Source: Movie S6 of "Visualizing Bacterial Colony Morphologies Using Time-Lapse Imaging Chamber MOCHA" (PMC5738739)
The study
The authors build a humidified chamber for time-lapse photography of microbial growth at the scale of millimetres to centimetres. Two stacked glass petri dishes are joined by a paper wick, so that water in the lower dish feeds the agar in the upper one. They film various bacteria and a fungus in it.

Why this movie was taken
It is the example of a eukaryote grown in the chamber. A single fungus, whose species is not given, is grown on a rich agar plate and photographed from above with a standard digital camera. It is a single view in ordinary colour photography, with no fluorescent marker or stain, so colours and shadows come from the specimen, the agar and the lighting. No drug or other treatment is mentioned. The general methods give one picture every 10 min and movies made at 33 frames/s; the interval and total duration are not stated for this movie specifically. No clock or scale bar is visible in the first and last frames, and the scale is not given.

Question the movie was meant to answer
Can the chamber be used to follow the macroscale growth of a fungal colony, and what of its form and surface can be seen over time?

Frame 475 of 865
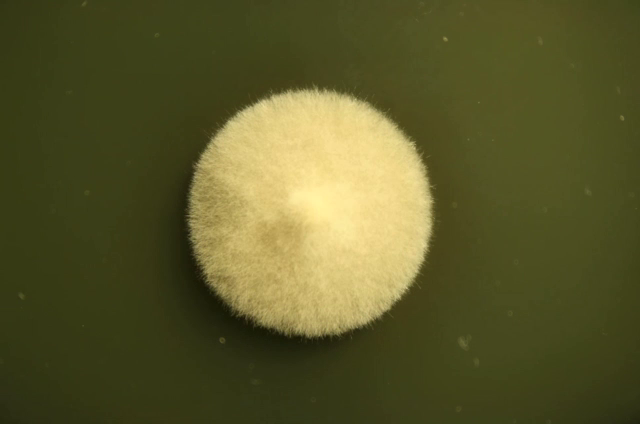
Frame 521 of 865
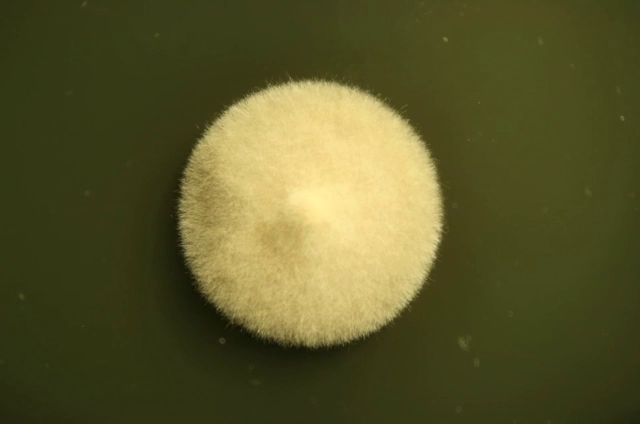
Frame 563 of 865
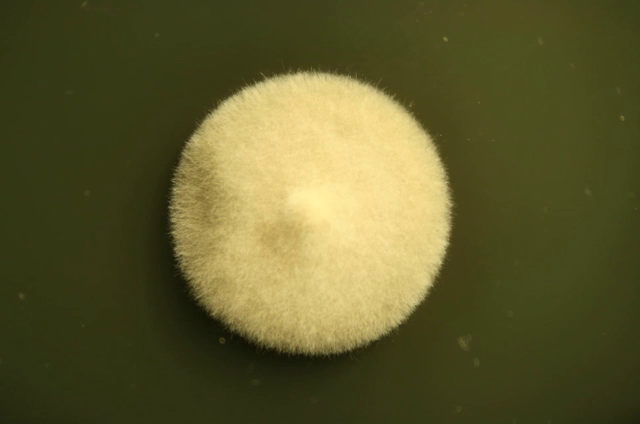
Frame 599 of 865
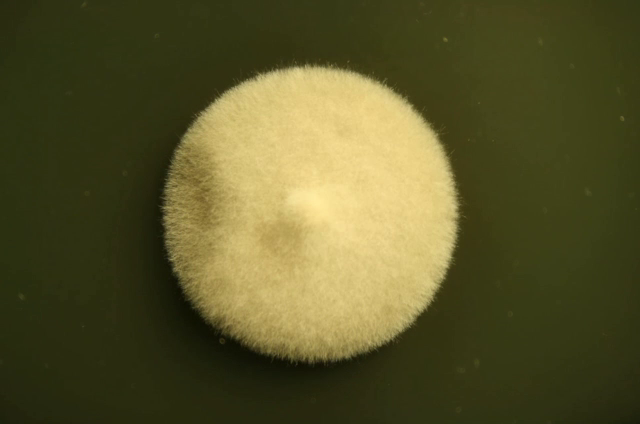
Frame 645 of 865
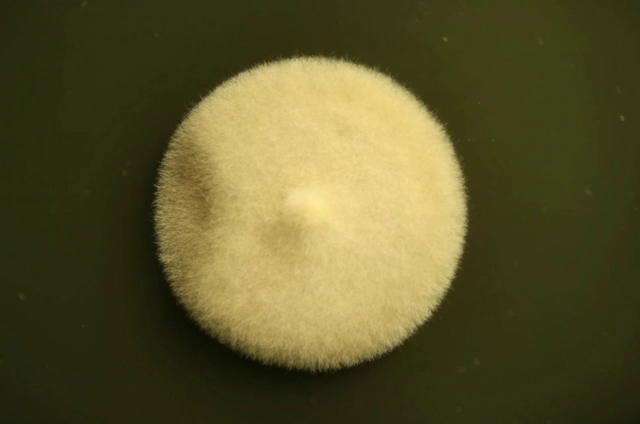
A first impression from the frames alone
A deepening rim patch with a nearly fixed, chord-like inner border, not well aligned with the light. Frames: from about 475-521 a dull zone forms near the margin, sharpens by 599-645 and broadens outward as new mat is added. Its inner edge cuts across the colony like a chord rather than following a radius or an arc, and moves far less than the margin. Its darkest core lies to one side of the direction in which the early shadow fell on the agar, so a symmetrical dome lit from one side does not fully explain it. Inference: a lower or looser aerial felt beyond a step, a sector with reduced aerial growth but normal spread, local wetting, or contact of the taller shoulder with the lid. Height is not measured.

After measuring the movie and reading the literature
Fungus colony grows a low wedge without slowing
In one filmed fungus colony, one flank kept spreading at the normal speed but probably built a lower or thinner coat of aerial threads, leaving a wedge whose shade deepened over time.

Height, lamp rotation, lid contact and subculture cannot be tested in this movie, and no other movie opened holds a comparable fungal colony (0 of 5). What follows concerns one wedge in one colony.

A fluffy colony spreads as a near-perfect disc for six days, but one flank changes. The lamp stands at upper right: early shadows point to az 222-224. Until frame 351 the left flank matches its mirror image about that axis (0.95-0.96). From frame 401 it falls away, reaching 0.45 at frame 851. Five choices of axis agree on the fall and place the onset at frames 401-451. A symmetrical dome cannot do this. Mat already laid down darkens at 55 of 66 points, though 14 of the 66 later rebound.

The first reader's border is not quite a chord nor quite fixed. It drifts 16-25 px while the margin moves 53-54, and it becomes a V: its width at the rim grows from 42 to 74 degrees, where a fixed chord would reach 104. The off-centre dark core does not need to contradict the lamp. The upper limb is the more contrasted in 7 of 7 frames and faces clearly further from the lamp in 4 of 7. At frame 551 both limbs face alike and still differ, so orientation is a partial account.

Two measurements bear on biology. The patch rim advances as fast as the rest: 17.01 against 16.87 px per 100 frames, with 12 of 12 azimuths in the range of the others. And single hyphae are resolved in the patch while the plateau beside it is blurred; at equal brightness texture is 5.6-6.0 against 3.3-4.1. With manual focus this suggests mat nearer the agar, or sparser. Against it, shading alone raised texture over the whole dim half at frame 501, and colour does not exclude pigment or wetting.

So normal spread and abnormal shade and texture are seen; a low or thin aerial mat is inferred; the cause is untested. A spontaneous sector and a local plate condition fit about equally. Visible neighbours arrive only at about frame 690. A shallow notch on the opposite rim from frame 781 is too young to interpret.

Fig 2f pictures the patch without comment, and the text mentions only hyphal detail. Sectors lacking aerial hyphae are well known, as in Podospora, where some mutants lacking aerial hyphae extend at near-normal speed. What is left is a time course of an ordinary kind of event.

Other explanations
1. Smooth symmetrical dome lit from one side. For: it explains the early dim lower-left half. Against: ratio 0.45 where 0.95-0.96 was normal, and 0.38-0.48 for every axis tried. About 4%.

2. Fixed external shadow or lid smear. For: the border moves little. Against: the agar there is not darker before the colony arrives, and texture is sharper, not smeared. About 3%.

3. Pigment or wetting. For: B/R falls to 0.35 in the core, and colour cannot exclude it. Against: the shaded side of the central knob also loses blue; two dark edges with a brighter floor (frame 851: 0.33, 0.54, 0.41 at az 150, 190, 210) suit shoulders better. About 10%.

4. Tall felt pressed on the glass with the patch left free. For: the plateau is flat-looking and blurred. Against: no contact line or condensation seen; headspace not given. It would still leave the patch lower, so it is a cause within the main account. About 7%.

5. Inhibition by neighbouring colonies. For: where neighbours meet the lower rim it slows (14.29, sd 1.35, against 16.87), though they disturb edge detection there. Against: visible neighbours enter at about frame 690, the patch at 401-451, and the patch rim does not slow. Unseen neighbours cannot be excluded. About 8%, also a cause within the main account.

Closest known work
PMC6162560 (opened, passages) is nearest. It states that sectors are frequent in filamentous fungi and often of unknown cause; Podospora Crippled Growth sectors lack aerial hyphae, grow slower and are pigmented. Same: a zone with less aerial mat beside normal mat. Differs: here the speed is normal, the species unknown and inheritance untested. It also reports IDC mutants lacking aerial hyphae with near wild-type apical extension, so the uncoupling itself is known. Left as new: only the frame-by-frame course of one such wedge.

PMC11980562 (opened, passages): Aspergillus terreus fluffy sectors on drug-free medium. Same: spontaneous sectors. Differs: those sectors are fluffier.

PMC5567307 (not opened; abstract opening): Cryphonectria CpSlt2 mutant, sectorization and near absence of aerial hyphae. Differs: a mutant.

PMC5738739 (opened): the source; pictures the patch without discussing it.

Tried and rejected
Global Otsu radii failed early and missed the dim rim; replaced by steepest-edge radii. Sharpness thresholding caught the whole shaded half at frame 451 and the script crashed; sharpness was re-tested at equal luminance. Colour ratio does not separate shade from pigment. A fixed chord fails the width test. Normalising to one lit spot is biased by exposure and browning; mirror azimuths were used, then checked on five axes. The claim that limb orientation fully explains the dark core was narrowed after a check. My first report said the mat darkens and then levels off; the grid shows that 14 of 66 points rebound.

